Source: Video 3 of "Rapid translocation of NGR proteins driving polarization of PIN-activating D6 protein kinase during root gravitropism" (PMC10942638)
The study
The authors turn living Arabidopsis thaliana seedling roots relative to gravity on a vertically mounted confocal microscope with a rotating stage, and follow proteins and signals thought to link gravity sensing in the root cap (columella) to auxin transport and bending.

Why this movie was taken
To compare the timing of four reporters during a series of 180° flips of roots lying horizontally. YFP-D6PK is a tagged kinase, under its own promoter, known to activate PIN auxin exporters. PIN3 is an auxin exporter (its tag is not stated). Calcium is reported by GCaMP3, brighter when calcium rises. DII-Venus is a yellow reporter degraded when auxin rises, so a dimmer signal means more auxin. Lines are in the Col-0 background; no drug is mentioned. The file opens on a title card, YFP-D6PK, and ends on a DII-Venus section stamped 119 min with a 20 µm scale bar; the reporters probably appear one after another, each with its own clock, but this is not stated.

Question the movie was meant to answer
Does each reporter's signal change after a flip, where, and how soon?

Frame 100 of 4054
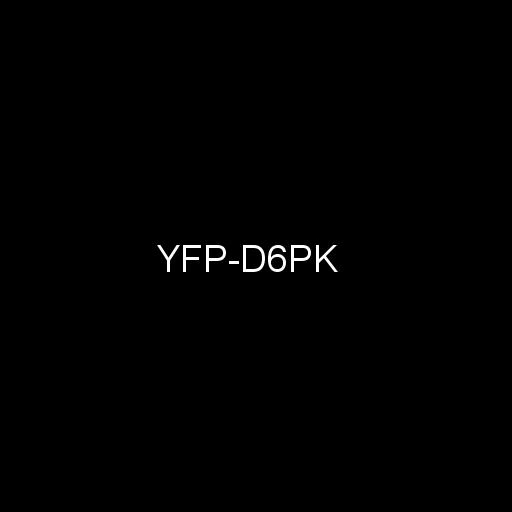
The Arabidopsis root senses gravity in the columella, the central cells of its cap, where dense starch-filled plastids (statoliths) settle onto whichever side of the cell is lowest. From earlier work, that settling is thought to bias auxin export: PIN3 in the columella plasma membrane sends more auxin toward the lower flank, where the extra auxin slows cell elongation and the root bends down. PIN exporters need phosphorylation to transport well, and D6PK, a kinase held at the plasma membrane and rapidly exchanged with internal compartments, is one of the enzymes that supplies it. A kinase moving to the lower membrane could therefore redirect auxin faster than relocating the exporter itself.

Flipping a horizontal root by 180° swaps its upper and lower flanks, so each flip asks the columella to reverse its polarity. Comparing D6PK, PIN3, calcium and DII-Venus, which dims as auxin rises, should show which steps come early enough to drive the others, though timing alone cannot prove cause.

No living tissue is in view yet: the frame only names YFP-D6PK as the first reporter. The kinase's starting distribution, and whether it is already skewed toward one flank, remain unknown until the root appears.

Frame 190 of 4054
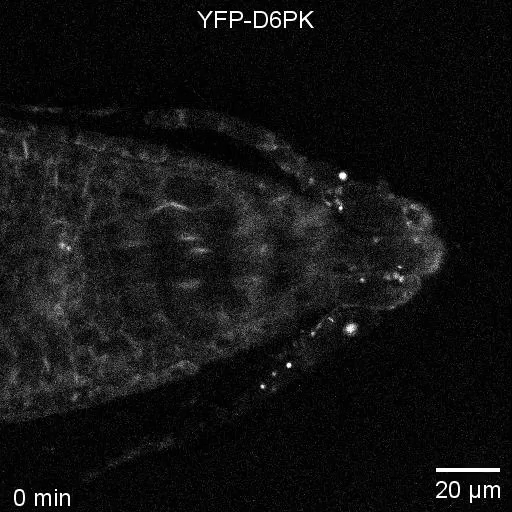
At the start of the series, the root already holds D6PK in a few discrete membrane domains within the cap. Short streaks of YFP-D6PK run along the root axis in the upper columella cells, probably the gravity-sensing tier, marking the side membranes that face one flank or the other. The end membranes and interiors of these cells are much dimmer, which fits a kinase concentrated on the sides where it could activate lateral auxin export.

The streaks are already uneven: the outermost one beside one flank is among the brightest, while its counterpart beside the other flank is missing. Which cell owns each streak is unclear, because the membranes of two neighbours press together closer than this image resolves, and without a marked gravity direction this single time point cannot show whether the bright flank is the lower one. Further back, meristem cells carry faint signal on their transverse walls, consistent with D6PK's known polarity at one cell end.

Older cap layers are peeling away from both flanks; bright dots there are probably compartments or autofluorescence in dying cells, not the gravity response. At 0 min, this is the baseline for later reversals.

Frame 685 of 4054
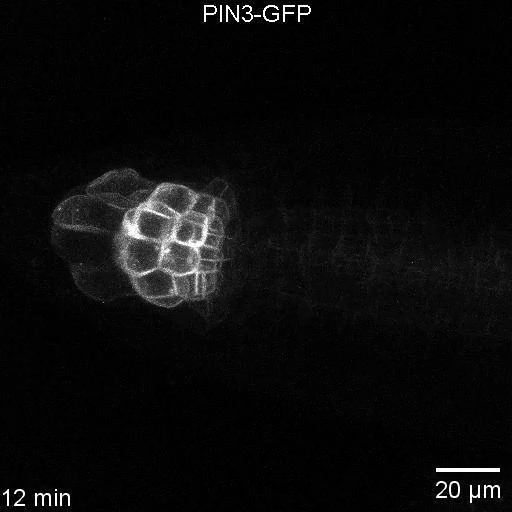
The columella moves D6PK from one side of its cells to the other within minutes of each turn. From 0 min, the streak beside one flank fades by about 4 min, and new streaks appear beside the opposite flank from 6–7 min and strengthen to 14 min. The root is turned at 14–15 and 29–30 min. Each time it carries its existing streaks with it at first, so the pattern just after a turn is the previous one rotated. The carried-over outer streaks then disappear in about 6–8 min, and streaks emerge from 7–8 min on the flank now facing the same way as before, presumably the lower one; this is weaker after the last turn. Focus shifts would not redo this three times toward the same orientation, so rapid exchange between membrane and internal pool is the likely mechanism. Neighbouring membranes remain unresolved, and the kinase's activity is not reported.

PIN3-GFP, in a second root, outlines nearly the whole surface of the columella cells, with weaker signal in older outer cap cells and faint signal in the stele. From 1 to 12 min its pattern barely changes while the tip advances about 25 µm, probably through growth. Both views have the same orientation, so they cannot test how PIN3 responds to a flip. The small internal dots are probably trafficking compartments.

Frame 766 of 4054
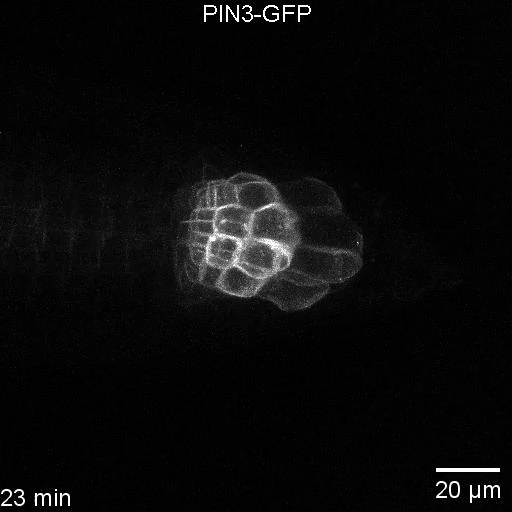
The columella carries its PIN3 pattern through the flip largely unchanged, as expected if the exporter stays in its existing membranes at first. From 12 to 21 min the pattern holds while the tip advances steadily by another 23 µm or so, about 2.5 µm/min, probably driven by cells elongating behind the field. The root is then turned between 21 and 23 min. The same strongly outlined cells, including the small cell near the meristem and the bright patch in its tipward neighbour, now lie on the opposite side of the image, and PIN3 still surrounds most of each cell.

The signal is somewhat dimmer after the turn, but broadly so, which points to a focus shift rather than loss from one flank. This first post-flip view comes within about 2 min, so it argues against wholesale early relocation of PIN3. It cannot exclude subtle or later redistribution, nor show whether PIN3's transport activity has changed.

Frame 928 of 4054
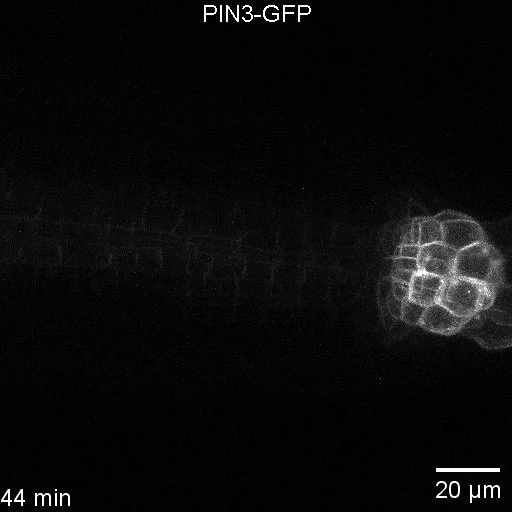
The columella keeps PIN3 largely where it was through at least 21 min in the new orientation. The same cells remain the most strongly outlined, including the small cell near the meristem and its tipward neighbour with the bright patch. Neither flank shows a sustained gain or loss. This extends the earlier 2 min view and suggests that PIN3 is not being moved wholesale between membranes; its activity could still change through phosphorylation, which this tag cannot report. Small polarity shifts, especially where neighbours share an interface, would escape the eye. A few internal dots are probably trafficking compartments.

Meanwhile the root advances about 64 µm, roughly 3 µm/min, carrying the outermost cap cells out of view. Its tip also moves about 12 µm sideways, faster toward the end, with little visible rotation of the cap itself. If that is the lower side, this fits the start of bending from unequal elongation behind the field, but drift is possible.

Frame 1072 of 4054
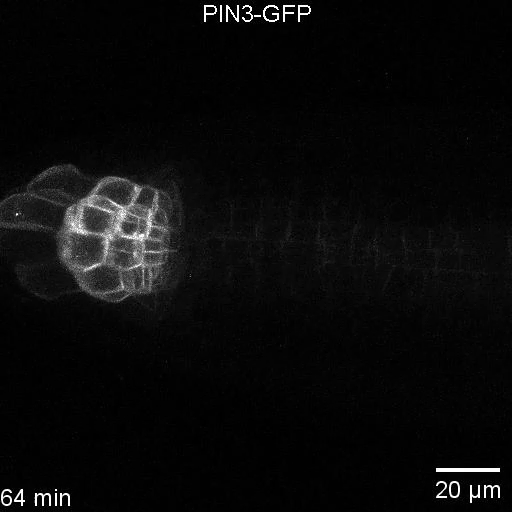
The columella keeps PIN3 on the same membranes through a second reversal, between 44 and 45 min, and for at least the next 19 min. The strongly outlined small cell near the meristem and its tipward neighbour with the bright patch have swapped sides with the root, yet remain the most strongly labelled. Membranes elsewhere brighten and fade between views without a lasting shift toward one flank, probably from focus. Two flips with the same outcome make wholesale PIN3 relocation an unlikely fast switch, though small polarity changes or altered transport activity would be missed.

The root keeps advancing at about 3 µm/min, so elongation behind the field is evidently not halted by the flip. Its tip shifts about 5–6 µm toward the flank bearing that small cell, mostly in the first 10 min, then slows. This could be earlier curvature persisting until the new stimulus opposes it, but drift is also possible, and no reversal of bending is visible yet.

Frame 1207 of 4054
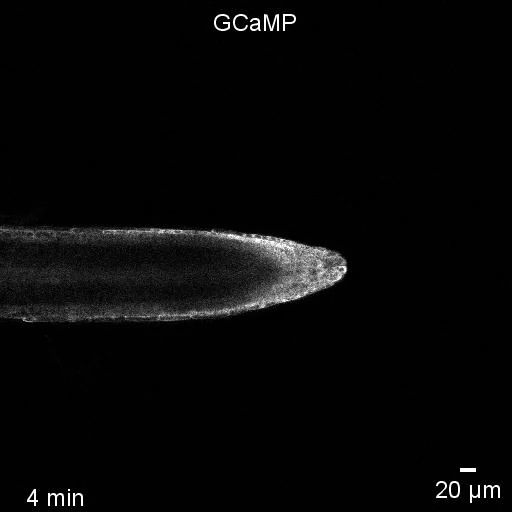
The root now reports cytosolic calcium: GCaMP3, in a third root, brightens when it binds calcium. In earlier gravity studies, calcium rises along the lower flank within minutes as auxin arrives, so this could serve as a fast readout of auxin flow.

This root is turned between 1 and 4 min, and by 4 min its cap and outer tissues are brighter on both flanks. The rise is strongest in the cap and in the lateral root cap and epidermis beside the meristem. A two-sided increase looks more like a general response to turning, or a focus change, than a purely lower-side auxin signal. One flank has a somewhat broader bright band near the meristem. If the root turned in the image plane, this was the slightly brighter flank before, so it may carry over the earlier state, but two views cannot establish that.

The dim meristem core need not be low in calcium, because reporter amount and imaging depth also affect GCaMP3 brightness.

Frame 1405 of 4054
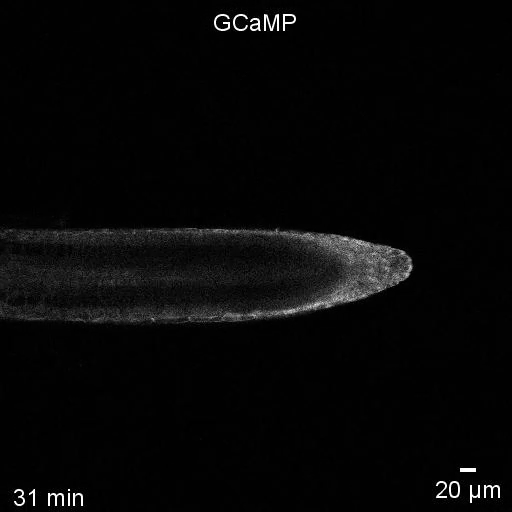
The root reverses its calcium asymmetry within about 3–8 min of being turned. The flank with the broader GCaMP3 band at 4 min has dimmed by 9 min, while the opposite lateral root cap and epidermis beside the meristem now form the brighter band. The root keeps the same orientation as it grows, so this is a change in tissue signal, and it supports the earlier idea that the 4 min band was left over from before the flip. Focus alone would not readily exchange the two flanks.

The new asymmetry peaks at about 8–9 min, when it already reaches some 300 µm behind the tip. It then weakens and becomes slight beyond about 250 µm, but lasts beside the meristem to 31 min. If this is the lower flank, that fits auxin moving shootward through the outer tissues and raising calcium, as in earlier gravity studies; GCaMP3 does not measure auxin itself. The broad cap signal fades too, consistent with a transient response to turning, though bleaching could contribute. The root advances at about 3 µm/min, with no clear bending yet.

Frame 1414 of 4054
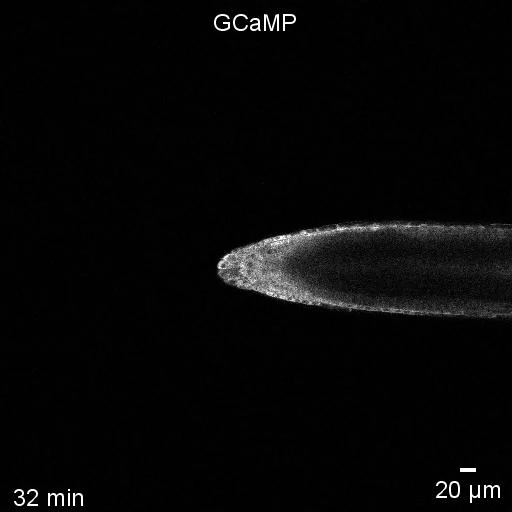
The root meets its new flip with the calcium asymmetry it already had. It is turned between 31 and 32 min, and a small projection about 165 µm behind the tip moves to the opposite side of the image with its flank, confirming an in-plane turn. The flank with the stronger GCaMP3 band at 31 min is now the opposite one in the image and still has the stronger band beside the meristem. This supports reading the 4 min band as left over from before the earlier flip: the outer tissues evidently need longer than about a minute to reverse.

Layered on this, the cap and the lateral root cap on both flanks brighten, as after the first flip. The repeat suggests a quick, non-directional calcium response to turning, perhaps mechanical, and shows that bleaching cannot explain all the earlier fading. Sharper cap cells and a dimmer core mean that focus also shifted, so the size of the rise is uncertain.

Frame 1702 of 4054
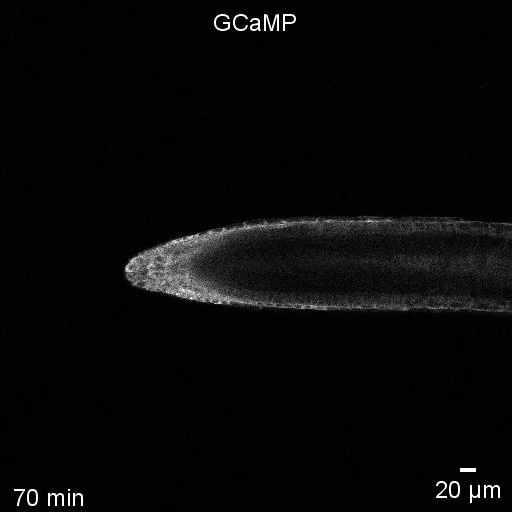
The root reverses its calcium asymmetry again, within about 6 min of the second turn. The carried-over band beside the meristem has faded by 38 min, while the lateral root cap and epidermis on the opposite flank are brighter. After both turns, the stronger signal moves to the flank now occupying the same side of the view, so calcium follows the root's orientation rather than staying with one flank. If that side is down, the timing fits auxin arriving through the outer tissues within minutes, although GCaMP3 cannot identify auxin as the cause.

The asymmetry persists through 64 min and is weak by 70 min. Its decline could reflect adaptation or partial reorientation, but bleaching and focus also matter.

The root advances at about 3 µm/min. Its tip shifts about 5 µm toward the calcium-rich flank while the tissue behind shifts slightly the other way, which suggests early bending better than whole-root drift, though the change is small.

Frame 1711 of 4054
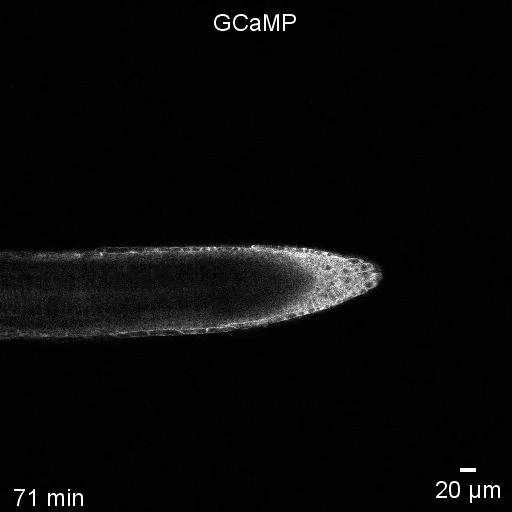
The root responds to a third turn, between 70 and 71 min, with the same quick calcium rise in the cap. GCaMP3 brightens across the cap and in the lateral root cap on both flanks within about a minute. Three turns with this outcome make a fast, non-directional response to turning more likely, although cap cells with dark interiors, probably vacuoles, now stand out more clearly, so a focus shift adds to the change.

The outer tissues have not reversed. The flank that held the weak calcium advantage at 70 min has moved across the view with the root, and its band beside the young meristem is still the stronger, by roughly a fifth, so its lead has if anything grown with the quick rise. As after the second turn, this looks carried over; reversal would be expected later, within about 6–8 min.

The tip also keeps its slight offset toward that flank, now on the opposite side of the view. This fits a small bend made before the turn, though an asymmetric cap could look similar.

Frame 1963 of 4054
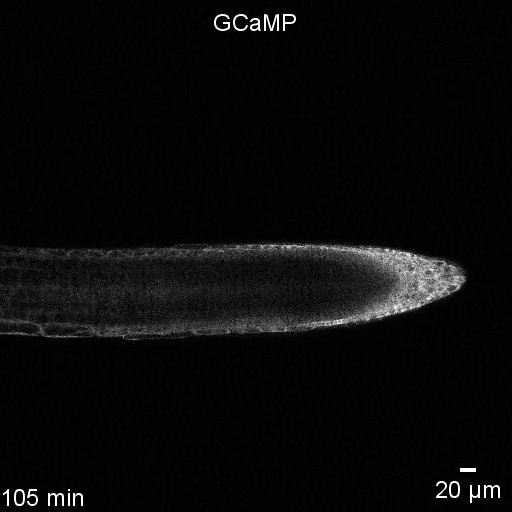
The root reverses its calcium asymmetry for a third time, within about 6 min of the turn. By 77 min the carried-over band is no longer the stronger one, and GCaMP3 is now brighter in the lateral root cap and epidermis of the opposite flank, most clearly 120–200 µm behind the tip. That flank occupies the same side of the view as the calcium-rich flank after both earlier turns, so the response is repeatable and tracks orientation. The advantage is short-lived: beside the young meristem the flanks are nearly equal from about 85–90 min, and further back only a few per cent separates them at 105 min. This looks like a pulse or adapting signal rather than a lasting one, whatever auxin, not measured here, is doing.

Growth direction changes later. The root advances at about 3 µm/min, and its tip holds or slightly extends its previous offset until about 90 min, then moves about 4–5 µm toward the calcium-rich flank by 105 min. This order fits calcium rising before unequal elongation redirects the tip, with old curvature probably persisting first; drift could contribute to so small a shift.

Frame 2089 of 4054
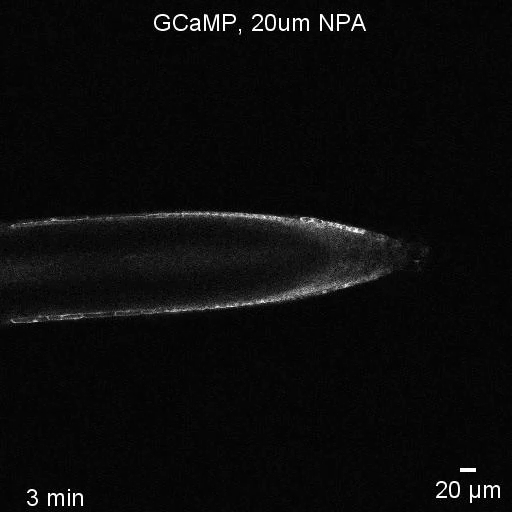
A fourth root now tests whether the calcium asymmetry needs auxin transport. It carries GCaMP3 and has been treated with 20 µM NPA, which from other work binds PIN exporters and blocks them directly, so statoliths could still settle while auxin export is blocked. This section does include a drug, unlike my earlier assumption of an untreated series.

The root is turned between 2 and 3 min, and its calcium pattern travels with it. One flank, carrying a few bright outer cap cells, is clearly the brighter beside the young meristem both before and after the turn; the other keeps a broader, diffuse band, and further back the flanks are similar. The root therefore starts with an asymmetry of its own, whatever its origin. The quick rise is small: the leading flank does not brighten, the other gains about a fifth, and the cap less than a tenth, unlike the strong rise across the untreated cap. NPA may weaken that response, but a different root and focus could too.

Untreated roots had not reversed this early either, so the test of NPA comes after about 6–9 min.

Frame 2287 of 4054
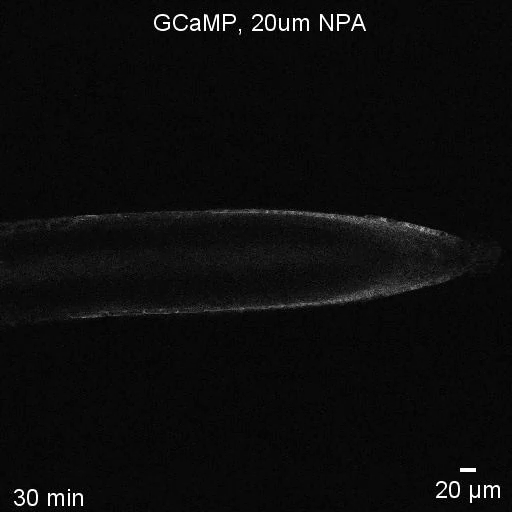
With NPA present, the root fails to build the one-sided calcium signal that untreated roots showed within about 3–8 min of a turn. From 3 to 30 min GCaMP3 fades on both flanks, and the flank that was brighter before the turn simply stays brighter, by about 35–50% beside the young meristem. The bright outer cap cells stay on it and the diffuse band stays opposite, with no sign that the lead is passing across. If NPA is blocking PIN-mediated export, auxin from the cap probably cannot be shifted to the lower flank, so the outer tissues receive no new directional signal. This supports auxin transport lying upstream of the calcium asymmetry, though this is one treated root after one turn, and bleaching may add to the fading and hide a small difference.

The root still advances about 90 µm, roughly 3.4 µm/min, so general loss of vigour is an unlikely explanation. Its tip keeps an almost straight course, with no clear bending, although untreated roots also shifted only a few micrometres over similar times.

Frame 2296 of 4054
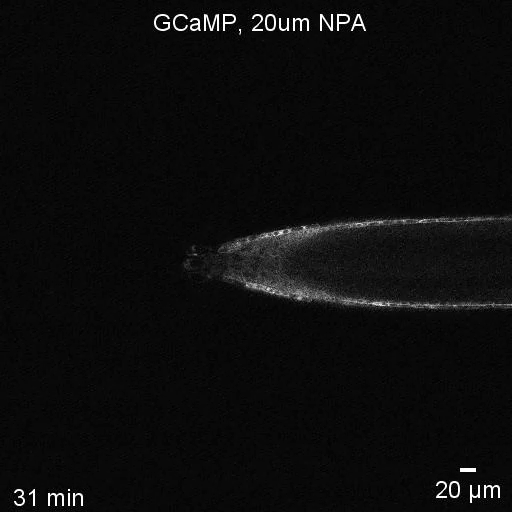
Under NPA, the root answers a second turn, made between 30 and 31 min, with a quick GCaMP3 rise on both flanks. The lateral root cap and the epidermis beside the meristem brighten by roughly a third on one flank and two thirds on the other, and the cap interior by more than half. This could mean that a fast, non-directional calcium response to turning does not need PIN-mediated auxin export, and may instead be mechanical. The first NPA turn raised the signal far less, however, and here outer cells gain sharper outlines while the faint stele stripe disappears, so a shift in focal plane probably contributes much of the rise. Bleaching alone evidently cannot explain all the fading from 3 to 30 min.

The flank with the bright outer cap cells has swapped sides with the root and still carries them. Signal beside the young meristem is now similar on both flanks, so no clear new asymmetry exists. Untreated roots had not reversed this early either; the second test of NPA comes after about 6–9 min in the new orientation.

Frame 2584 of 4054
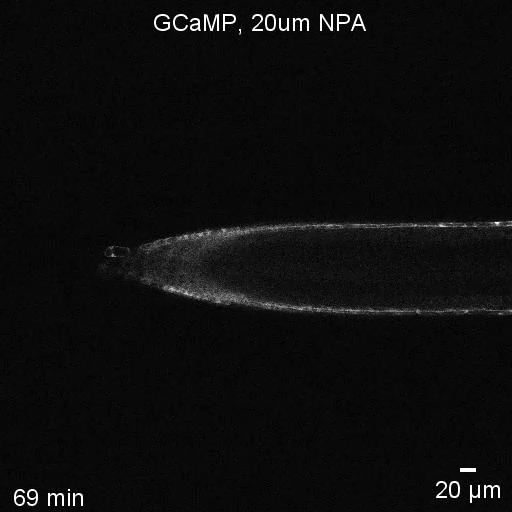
With NPA present, the root again fails to build a strong one-sided calcium signal, this time over 38 min in one orientation. Untreated roots had reversed by about 6–8 min, yet here GCaMP3 still marks both flanks at 37 min and afterwards. Nearer the tip, where one flank began brighter in the outer cap cells, the two sides slowly even out. Beside the young meristem the opposite flank keeps a slightly stronger diffuse band, by about 10–15%, but most of this was present at 31 min, it is the same tissue flank that led before the turn, and it never spreads shootward as a dominant band. A weak response from incompletely blocked export remains possible, since this flank now faces the way that drew calcium in the untreated root.

This repeat strengthens the case that PIN-mediated auxin transport is needed for the normal calcium asymmetry, though both turns come from one root.

The root still advances about 100 µm, near 2.7 µm/min, so growth continues. The tissue behind shifts several micrometres toward the slightly brighter flank while the tip barely moves sideways. That is not bending toward that flank; slow tilt or drift could explain it.

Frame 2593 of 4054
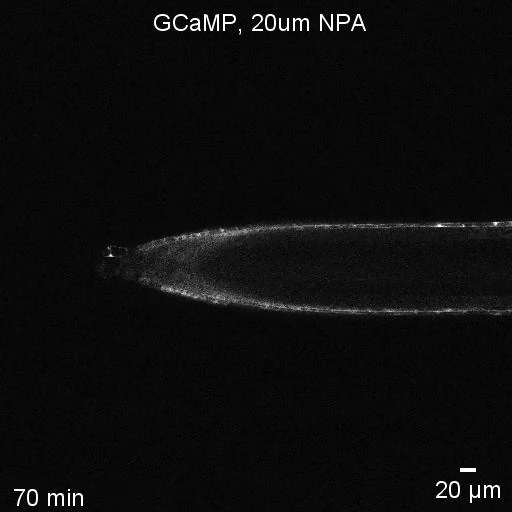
The NPA-treated root has not been turned in this minute, and its calcium pattern stays essentially the same. A loose cap cell at the tip and the bright spots further back along one flank all remain on the sides they occupied at 69 min. GCaMP3 still marks the lateral root cap and epidermis on both flanks, with the slight diffuse advantage beside the young meristem on the same flank as before, perhaps a little weaker.

The absence of a rise is informative: the quick two-sided brightening seen within about a minute of the second turn does not appear here without one, as expected if turning triggers it. The cap interior dims slightly, but the loose cell's outline also breaks up while its bright spot sharpens, so a small focus shift is likelier than a real fall in calcium. Growth of a few micrometres fits the earlier rate, and no bending is visible.

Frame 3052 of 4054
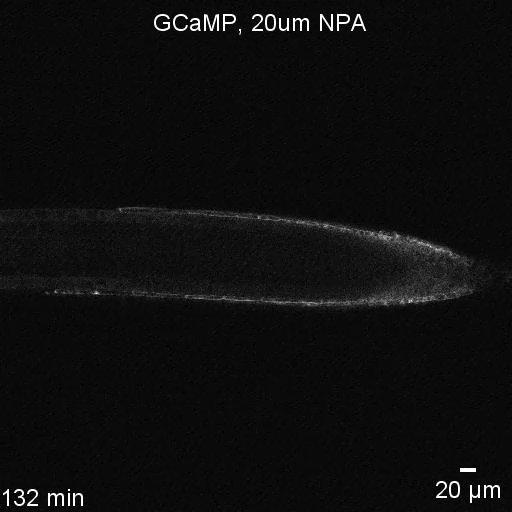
With NPA present, the root is turned a third time, between 70 and 71 min, and again does not convert its calcium pattern into a new one-sided band. Within a minute GCaMP3 rises by roughly 10–15% beside the young meristem on both flanks and by about 30% in the cap interior. The rise then barely decays for 15–20 min, unlike the untreated root, where the quick excess on the formerly lower flank was gone in about 5 min, so a shift in focal plane explains it at least as well as a calcium transient. From 71 to 132 min the outlined outer cap cells on the flank with the loose tip cell lose their lead near the tip, while the flank opposite keeps its small advantage of about 10–15% beside the young meristem. That is the same tissue flank that led through both earlier turns. Calcium thus stays with the tissue instead of following orientation, which supports a need for PIN export.

The bright outer layer ends abruptly on both flanks while dimmer tissue continues shootward. It is therefore probably lateral root cap, so earlier notes may have overstated the epidermal share in this root.

The root advances at about 2 µm/min, slower than before, perhaps from prolonged drug exposure or imaging. Its tip keeps its course, with no clear bending.

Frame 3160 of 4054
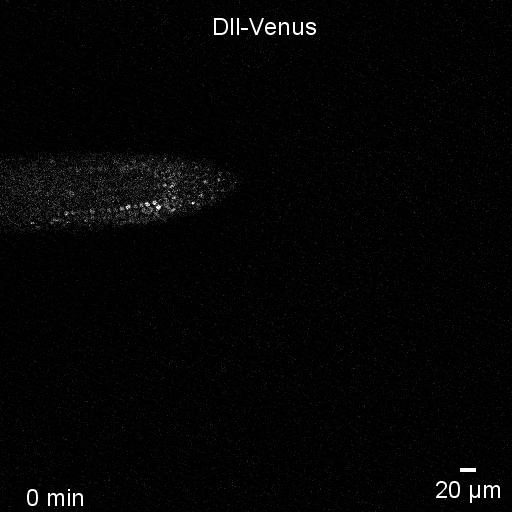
A fifth root now reports auxin directly, and at 0 min its two flanks already differ. DII-Venus is a nuclear reporter, and auxin drives its degradation through the TIR1/AFB receptors, so nuclei that keep it probably lie in cells with less auxin. One flank carries a file of bright nuclei beside the young meristem, about 100–150 µm behind the tip, with weaker nuclei continuing shootward. The matching tissue on the other flank has only faint signal. The file lies some 20–30 µm inside the root surface, so it is probably young epidermis or inner lateral root cap. The cap and meristem core are mostly dim, with scattered nuclei.

This asymmetry could be left from an earlier orientation or reflect the present one; a slightly tilted optical plane or uneven expression could also produce it. Each flank's response to a turn is the real test. Loss reports auxin arriving, whereas recovery needs new reporter synthesis, so both should lag the auxin change itself.

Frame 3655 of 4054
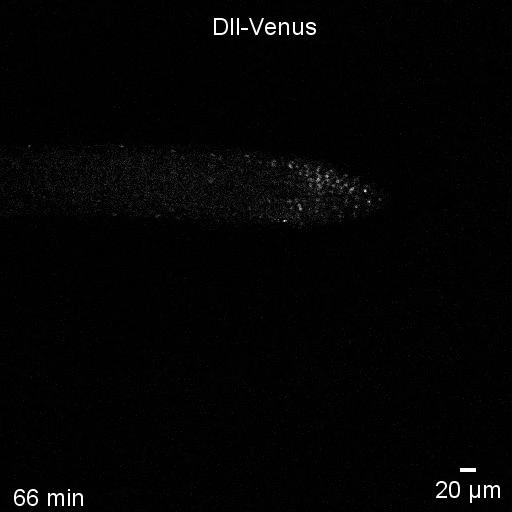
The root reverses its auxin asymmetry over tens of minutes while holding one orientation. Over the first 14 min or so, DII-Venus beside the young meristem dims on both flanks by about a third, leaving their ratio unchanged, so this early fading may be bleaching. The flank-specific change comes next. In the cap the flanks are equal by about 20 min and reversed by 28 min; beside the young meristem the bright nuclear file keeps weakening, and the flanks become equal at about 45–50 min. This fits auxin reaching that flank and driving reporter degradation. Nuclei on the opposite flank, in the cap and beside the youngest meristem, brighten from about 35–40 to 66 min, probably as lower auxin lets newly made reporter accumulate. Loss then gain on opposite flanks argues against bleaching alone, though a tilting focal plane could contribute. The 0 min pattern therefore probably preceded a turn made just before this clock began.

Bending follows: the root advances at about 2.8 µm/min, and its tip shifts about 20 µm toward the flank that lost DII-Venus, mostly after 34 min, while tissue behind moves slightly the other way. This is the expected direction if auxin slows elongation there. DII-Venus changes later than calcium did in the other root, but degradation and synthesis delays mean that auxin itself need not arrive later.

